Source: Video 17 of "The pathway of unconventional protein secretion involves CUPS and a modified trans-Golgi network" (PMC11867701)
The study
The authors starve budding yeast in potassium acetate, which triggers release of some cytoplasmic proteins that cannot enter the ER–Golgi route. They use genetics, secretion assays and fast super-resolution confocal live imaging (SCLIM) to ask which membranes and trafficking proteins take part.

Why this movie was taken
It is one of a set following two markers together in living cells early in starvation (1 h in 2% potassium acetate). Magenta is Grh1-2xmCherry, which marks CUPS, the compartment for unconventional protein secretion that appears on starvation. Green is GFP-Snc2, a v-SNARE (membrane fusion protein) tagged at its own locus and expressed from the Sed5 promoter. There is one panel, a deconvolved 3D view built from optical sections 100 nm apart, with X and Y axes drawn. Images are 10 s apart, played at 20× speed; no clock is printed. One grid unit is 0.528 µm. The caption's 'same cell as in Video 4' appears misnumbered; Video 16 is probably meant.

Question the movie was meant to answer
Where are Snc2-labelled structures relative to Grh1-labelled ones, and how do the size, shape and position of each change over time?

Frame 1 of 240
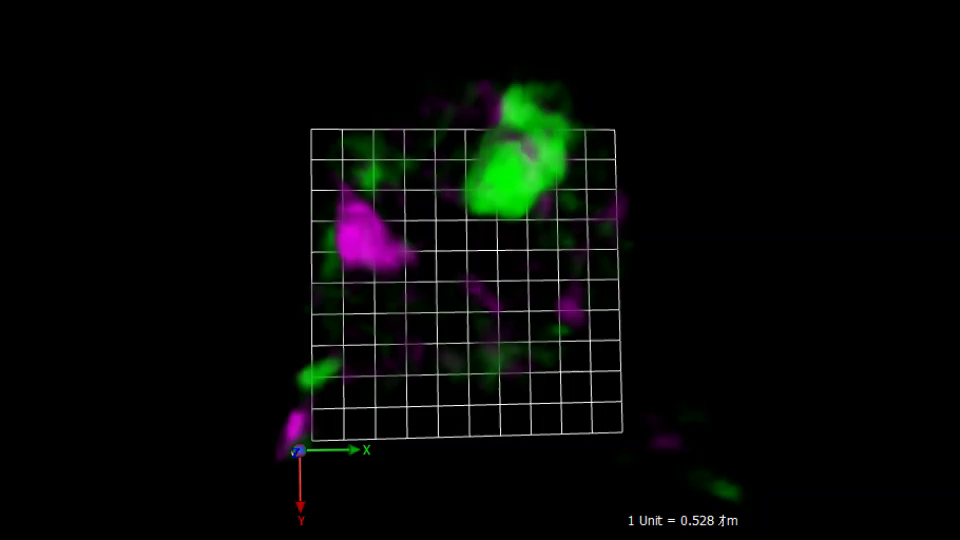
This budding yeast cell, starved for 1 h, keeps two membrane markers in largely separate compartments. Grh1, the yeast GRASP protein, normally sits on early Golgi membranes and ER exit sites. In starvation it gathers into CUPS, clustered vesicles and tubules implicated in releasing proteins that lack an ER entry signal. Snc2 is a v-SNARE that drives secretory vesicle fusion and is retrieved by endocytosis; in growing cells it is enriched at the bud surface and on internal membranes (PMC13200705). No Snc2 rim outlines this cell, so the Snc2 seen is mostly internal. The movie asks whether Snc2 membranes meet CUPS, and whether such contact lasts.

About half the visible Grh1 lies in one wedge-shaped body, about 1 by 1.4 µm. Electron tomography found CUPS averaging about 200 nm (PMC4868542), so this is probably several clustered together, enlarged by blur. Most Snc2 lies in a lobed mass of about 1.5 by 2.4 µm. It could be a vesicle cluster, perhaps at a growth site, or endosomal or late-Golgi membrane; this marker alone cannot say. More than 1 µm separates the two bodies. Weak Grh1 in a cleft of the Snc2 mass, and faint Snc2 beside the Grh1 body, allow limited contact, but one view cannot tell touching from overlap in depth.

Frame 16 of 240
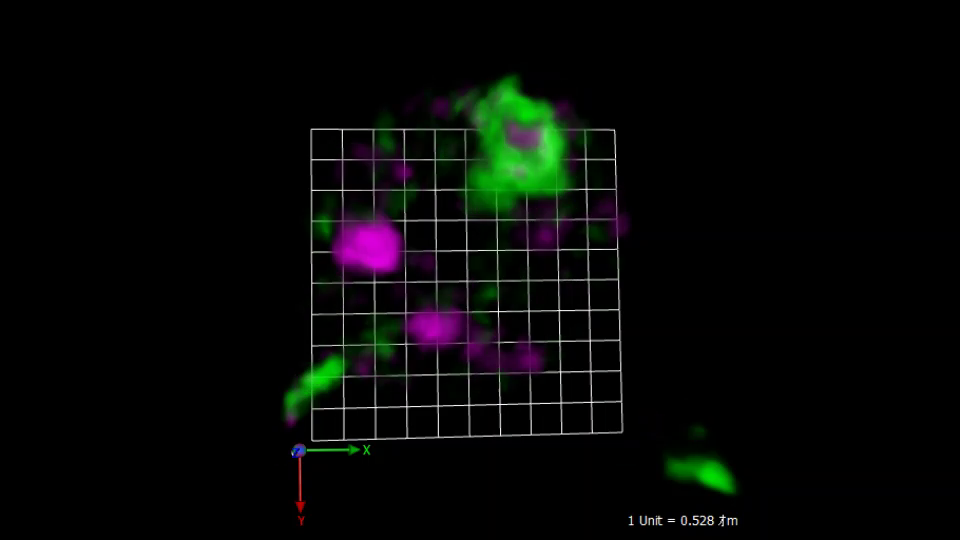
Both compartments are being remodelled while staying mostly separate. The main Grh1 body, probably the CUPS, draws in its pointed extensions and becomes a compact body about 1.1 µm across in nearly the same place. That suggests flexible, clustered membranes rearranging rather than a rigid organelle. A second Grh1 body, about 0.9 µm wide, now lies nearly 2 µm away, with fainter elements trailing from it. Scattered Grh1 membranes may have gathered there, or a piece may have left the main body; no step of either is seen.

The Snc2 mass has loosened from dense lobes into a ring-like shape around a gap about 0.5 µm wide that holds weak Grh1 signal. This strengthens the earlier hint of close apposition, though Grh1 could lie above or below the gap. Snc2 membrane could be curving around Grh1 elements, but the large Grh1 bodies remain free of any Snc2 coat. Elsewhere, two outlying Snc2 structures, possibly in neighbouring cells, have lengthened or brightened.

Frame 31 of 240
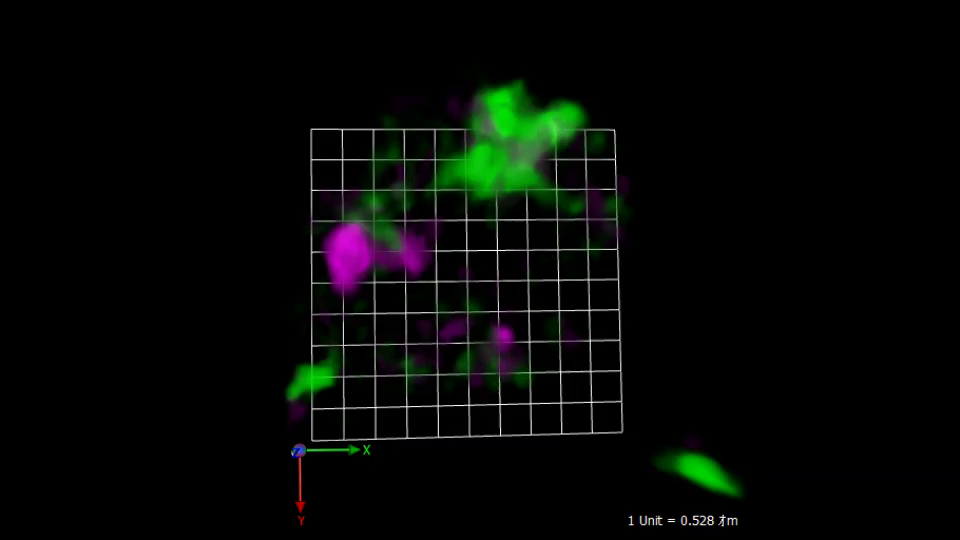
The CUPS membranes keep changing partners while the large Snc2 compartment rearranges. The main Grh1 body has become narrower and taller, about 0.8 by 1.2 µm, and now connects through a weaker bridge to a side lobe roughly 1 µm away. A tubule or cluster may be extending from it, or a scattered element may be docking; the step itself is not seen. The second Grh1 body has not persisted as a compact mass: only a small spot and faint fragments remain nearby, so it was probably a loose, transient gathering.

The Snc2 ring has opened into several lobes around a pale centre where weak Grh1 signal still overlaps, which argues against a lasting Snc2 enclosure of Grh1 membrane. Small Snc2 elements now lie against the top of the main Grh1 body and along its bridge, closer than before. Brief contact there is plausible, but overlap in depth could look the same, and nothing shows fusion.

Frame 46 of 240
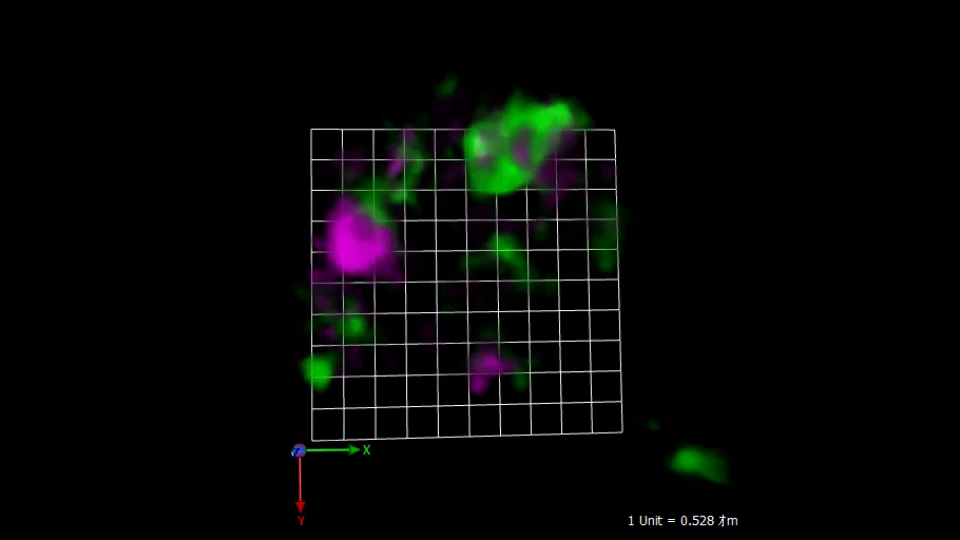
The CUPS appears to have taken its side lobe back in, while a Snc2 element presses more closely against it. The main Grh1 body is now about 1.1 by 1.3 µm and holds roughly a quarter more Grh1 signal; the separate lobe and bridge are gone. The gain favours retraction or merging over dispersal of the lobe. A small Snc2 structure sits in a notch on the body's upper shoulder, where Grh1 signal dips. This is the second view in a row with Snc2 there, so contact looks more than momentary, but Grh1 and Snc2 remain distinct and fusion is not shown.

The large Snc2 compartment contracts sharply: its outline falls by about a third, from 2.4 to 1.5 µm², and it loses about a quarter of its signal. Vesicles may have left it, though membrane hidden behind the dense body would look the same. The scattered Snc2 elements do not brighten enough to account for the loss. It has also closed around two pockets, each roughly 0.4–0.5 µm, holding weak Grh1 signal, so apposition or enclosure may recur. A curved Snc2 element about 1 µm long appears mid-cell, perhaps a tubule or aligned vesicles, and Grh1 has regathered near the second site.

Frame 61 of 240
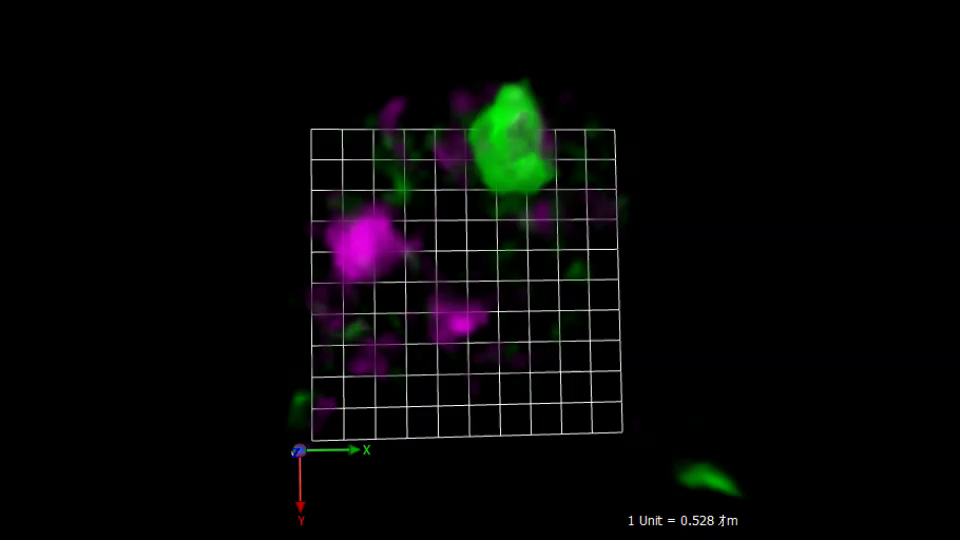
The Snc2 compartment has compacted and its contacts with Grh1 membranes have changed, while the CUPS persists. The Snc2 mass has drawn in its side extension to form an upright body about 1.2 by 1.9 µm. It keeps a dimmer hollow with faint mixed Grh1 signal, but the two distinct Grh1-holding pockets are gone and weak Grh1 patches lie along its flanks. The total Grh1 signal over the mass drops only slightly, so Grh1 membrane may mostly have been rearranged or covered rather than expelled, or the mass may have turned.

The main Grh1 body stays in place at about 1.2 µm across. The Snc2 element has left its shoulder and the notch has filled, so that contact was transient. A short Grh1 projection now points toward mid-cell with a faint Snc2 element at its base, perhaps a new, equally brief encounter.

A brighter Grh1 cluster, about 1 µm wide, lies roughly 1 µm nearer the CUPS than the earlier second cluster. It could have moved and grown, or formed anew. The curved mid-cell Snc2 element has gone, consistent with a mobile carrier or tubule.

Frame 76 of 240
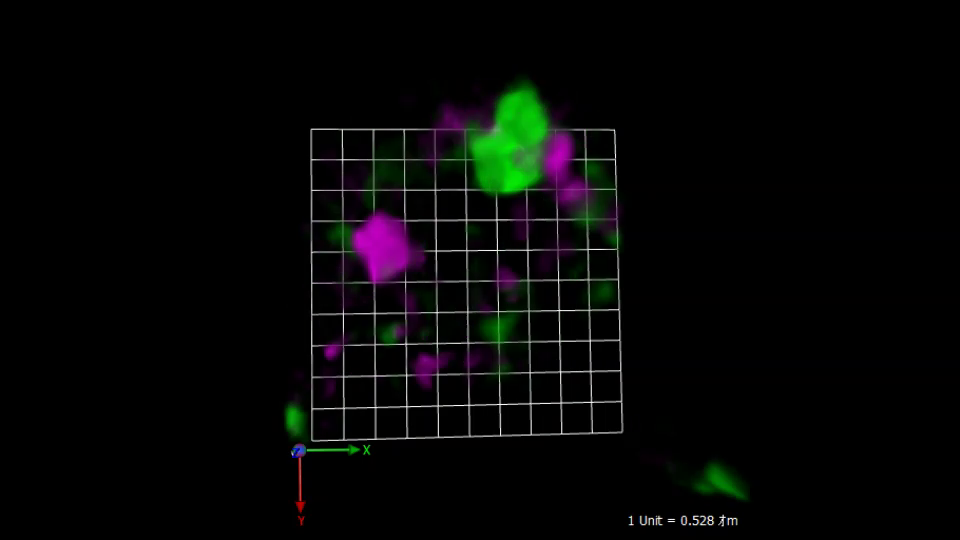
The scattered Grh1 membranes redistribute while the main CUPS persists but becomes smaller. The CUPS is now about 0.9 by 1.2 µm, with firmer edges, and has lost close to a third of its Grh1 signal in 10 s. It may have shed membranes or moved partly out of the imaged depth, rather than only tightened. Its mid-cell projection has shrunk to a faint stub, and the Snc2 element at the projection's base has gone, so that encounter was brief too. Another faint Snc2 patch now adjoins the CUPS on its opposite side, and a trace overlaps its lower edge, but the body gains no visible Snc2 coat.

The Grh1 cluster in mid-cell did not last: only smaller fragments remain, one near the earlier second site. Meanwhile a brighter Grh1 element, about 0.5 by 0.9 µm, lies against the flank of the Snc2 compartment, with another trailing from it. Weak Grh1 patches there may have gathered, or membrane may have arrived from elsewhere.

The Snc2 mass has pinched into two joined lobes, keeping its hollow with a faint mixed signal. This fits a flexible, multi-part compartment, though the lobes may have been stacked in depth before. Apposition is clear in this view; fusion is not.

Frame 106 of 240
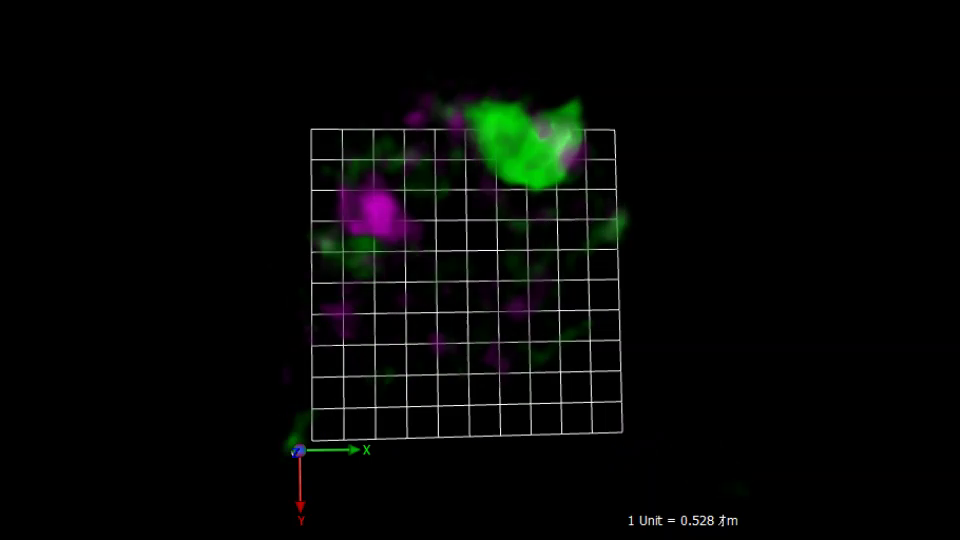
The CUPS loosens and shifts while Grh1 membranes again become closely associated with the Snc2 compartment. The main Grh1 body has lost its firm edges: a dense core of about 0.6 by 0.8 µm now sits in a weaker Grh1 halo about 1.3 µm wide, as expected if clustered vesicles and tubules are spreading apart. Its centre has moved roughly 0.6 µm while the Snc2 mass shifted less and in another direction, so whole-cell drift alone does not explain it. Faint Snc2 patches now lie just below it, partly in the space it left. They are neighbours, not a coat.

The two Snc2 lobes first rounded up around mixed Grh1 signal, then opened into a cup about 1.9 µm wide. The separate Grh1 element on its flank has gone, while Grh1 lies in the cleft and overlaps Snc2 along one arm. That element was probably drawn into or behind the cup, so enclosure seems to recur briefly. Stacking in depth could also explain the overlap, and fusion remains unproven.

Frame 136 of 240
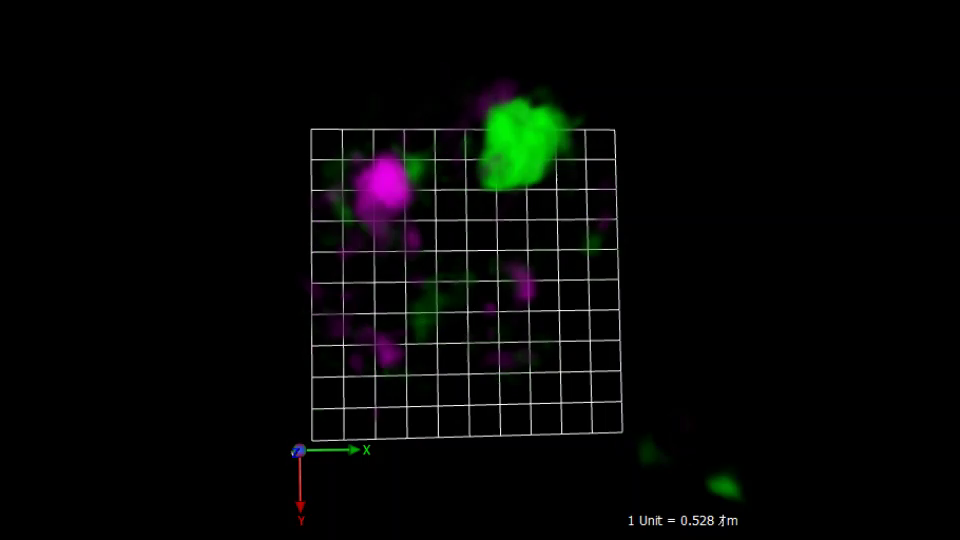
The CUPS gathers itself again and moves toward the Snc2 end of the cell, while the Snc2 compartment loses most of its visible Grh1. The main Grh1 body first broke into a few joined lobes. It then drew together into a bright body about 1.0 by 1.2 µm and shifted about 0.8 µm in the last 10 s, its largest move so far; the Snc2 mass moved only 0.1 µm. Its loosening was therefore reversible rather than disassembly. It also gained about a third more Grh1 signal over 20 s, while Grh1 in and around the Snc2 compartment fell about fourfold and the cell total stayed level. Grh1 membrane passing from the Snc2 region to the CUPS would explain this, but no carrier is seen, and dense Snc2 may hide some Grh1.

The Snc2 patches once below the CUPS are gone; others now touch its mid-cell shoulder and opposite flank, so its neighbours turn over without forming a coat. The Snc2 cup rounded up with mixed signal inside, then became a dense body about 1.5 µm across. A trace of Grh1 remains in a pocket of about 0.4 µm at one corner, with a patch outside the opposite edge. A mid-cell Grh1 cluster also formed and vanished.

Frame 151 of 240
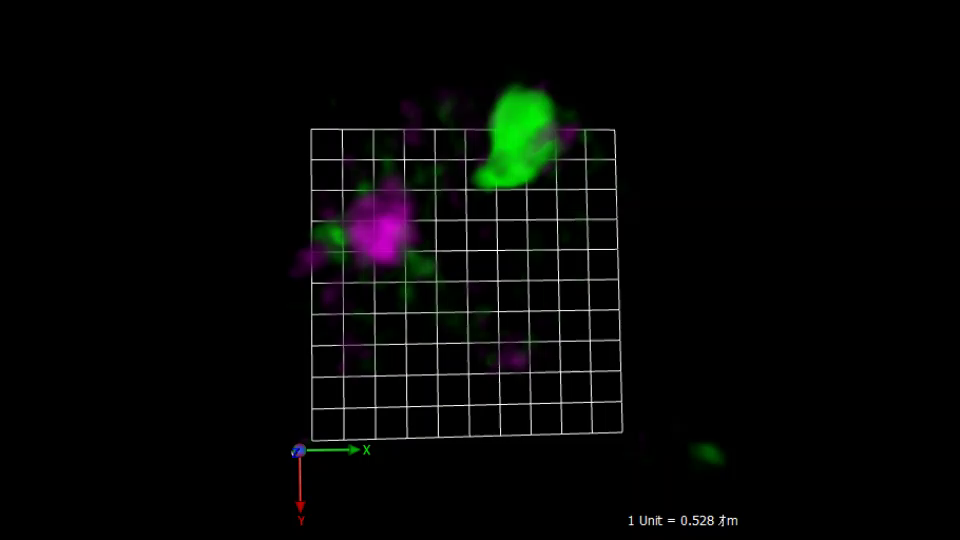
The CUPS loosens a second time and swings back, so its compact state looks like one phase of continual rearrangement. The bright Grh1 body has spread into a mass about 1.1 by 1.4 µm, dimmer at its peak, with a dense core off to one side. Its total Grh1 signal is unchanged, so membranes have spread apart rather than left. Its centre has moved back about 0.8 µm, nearly undoing its previous move, while the Snc2 compartment barely moved; cell drift cannot explain this. Flexibly clustered vesicles and tubules would behave this way, and the reversal argues against directed transport toward the Snc2 compartment.

Snc2 neighbours have changed too: the mid-cell shoulder patch is gone, and a brighter one lies on the opposite flank, between the CUPS and an outlying Grh1 element. Another sits at the lower mid-cell edge. These are side-by-side contacts, without a coat or visible fusion.

The Snc2 mass has narrowed and grown a foot toward the CUPS side. Mixed signal now fills a pocket at the bend and a streak leading to a Grh1 element outside, perhaps Grh1 membrane passing into or out of a fold, or lying above it. Two scattered Grh1 clusters have dispersed.

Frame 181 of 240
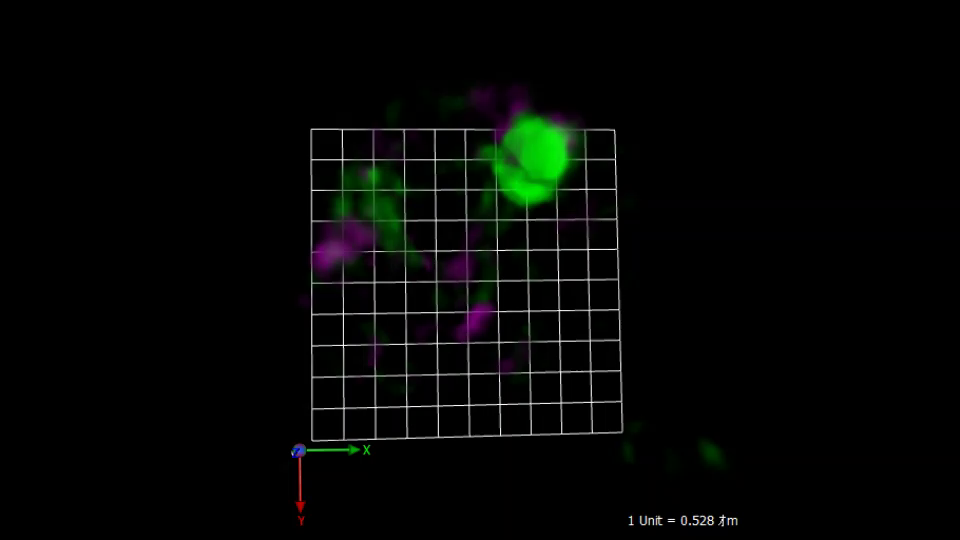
The CUPS first rounds up, then loses its compact form, the biggest change in it so far. The Grh1 body becomes about 0.9 µm across after shifting roughly 0.6 µm away from mid-cell. It then becomes a dimmer, elongated mass about 0.5 by 1.2 µm holding about half as much Grh1 signal as 10 s before. Two Grh1 elements, 0.5–0.7 µm long, appear in mid-cell, but the scattered pool gains less than half of what the body lost. CUPS membranes may have dispersed partly there and partly too thinly, or too deep, to see. Grh1 has also been fading across the whole cell, probably by bleaching, but too gradually to explain a halving in one step.

Scattered Snc2 patches give way to longer, arched elements near where the CUPS had been. One runs beside it for over 1 µm, and a pale spot within the Grh1 mass suggests overlap. This is the most extensive Snc2 apposition yet, though still not a coat or proof of fusion.

The large Snc2 compartment rounds into a lobe cupped by a crescent, with little Grh1 in the narrow cleft. The Grh1 element that briefly lay on its flank is gone, while weaker patches adjoin its far edge. Faint Snc2 strands reach toward the mid-cell Grh1 elements, possibly tubules or aligned vesicles.

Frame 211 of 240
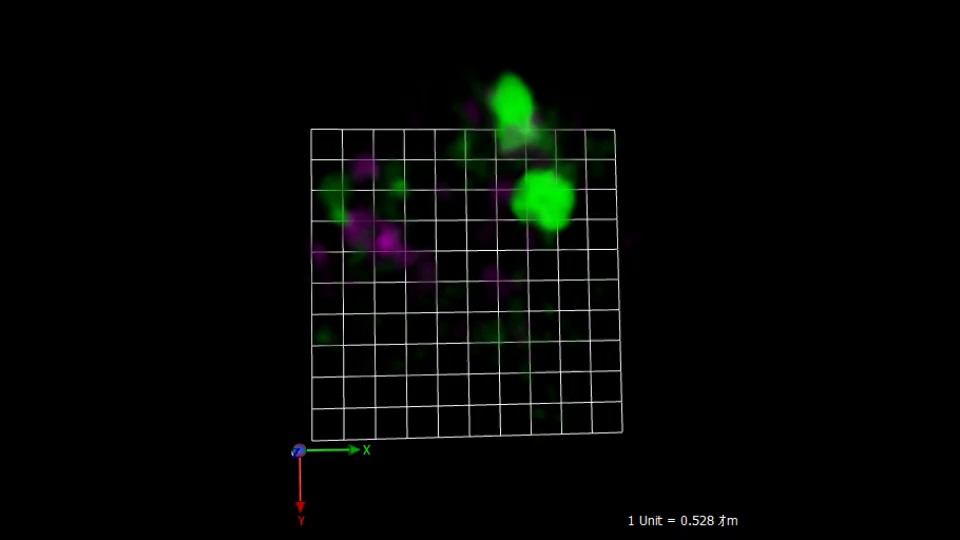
The large Snc2 compartment comes apart into two bodies, which suggests it was a composite of loosely joined parts. Its lobe and crescent first stretched into a stacked, waisted mass over 2 µm long. They now lie about 0.3–0.4 µm apart, one roughly 0.8 by 1.3 µm and the other about 1.1 µm across. Snc2 in the gap is below a tenth of that in the bodies and their combined signal is unchanged, so any link is thin and little membrane is lost. Membrane fission, separation of clustered vesicles, or parting of bodies previously stacked in depth could each explain this. Mixed signal at the facing end of the narrower body, with faint Grh1 in the gap, places some Grh1 there, but does not show that it drives the split.

The CUPS briefly regathered into a bright body with a Snc2 element against its mid-cell flank. Its Grh1 signal doubled in 10 s, so its earlier dimming was not simple bleaching; membranes had dispersed or left the imaged depth. It then faded by half again into joined lobes about 1.2 µm long. The Snc2 arches have given way to two patches, one touching the CUPS, so even that extensive apposition was transient. The mid-cell Grh1 elements vanished as the CUPS regathered, but the movie does not show whether they joined it.

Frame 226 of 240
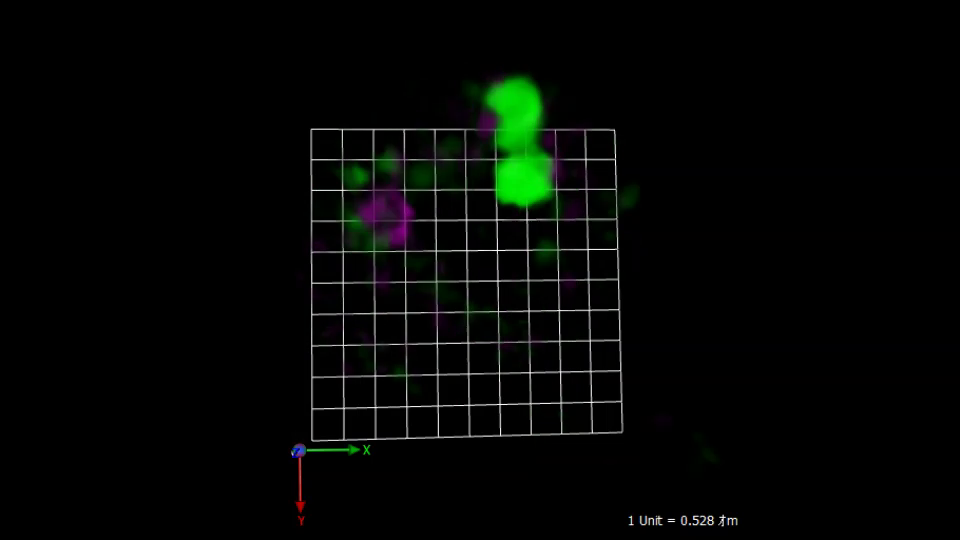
The two Snc2 bodies appear linked again, so the break-up I described last time was brief, at least in this view. Each is about 1 µm wide, and a neck of roughly 0.5 µm, about 60% as bright as they are, joins them. Their combined signal has hardly changed. Reattachment of clustered vesicles, membrane fusion, or overlap in depth could each explain the link. The mixed signal that lay at the facing end of one body is gone, and little Grh1 is visible at the junction. Grh1 patches instead sit in a notch on one body's flank and along the other's far edge, so Grh1 membrane may have moved outward or be hidden behind Snc2.

The CUPS draws its joined lobes into a rounder mass about 1 µm across, with a dim centre and a brighter outer edge, and shifts about 0.4 µm. Its Grh1 signal holds level, so this is rearrangement rather than loss, but it is now about a quarter of its starting value. Grh1 across the cell has fallen equally, so bleaching probably explains much of this and makes the fine shape less certain. Snc2 patches lie along its lower outer side, with slight overlap, and others sit just above it. Its Snc2 neighbours have changed again, but they form no visible coat and fusion is not shown.

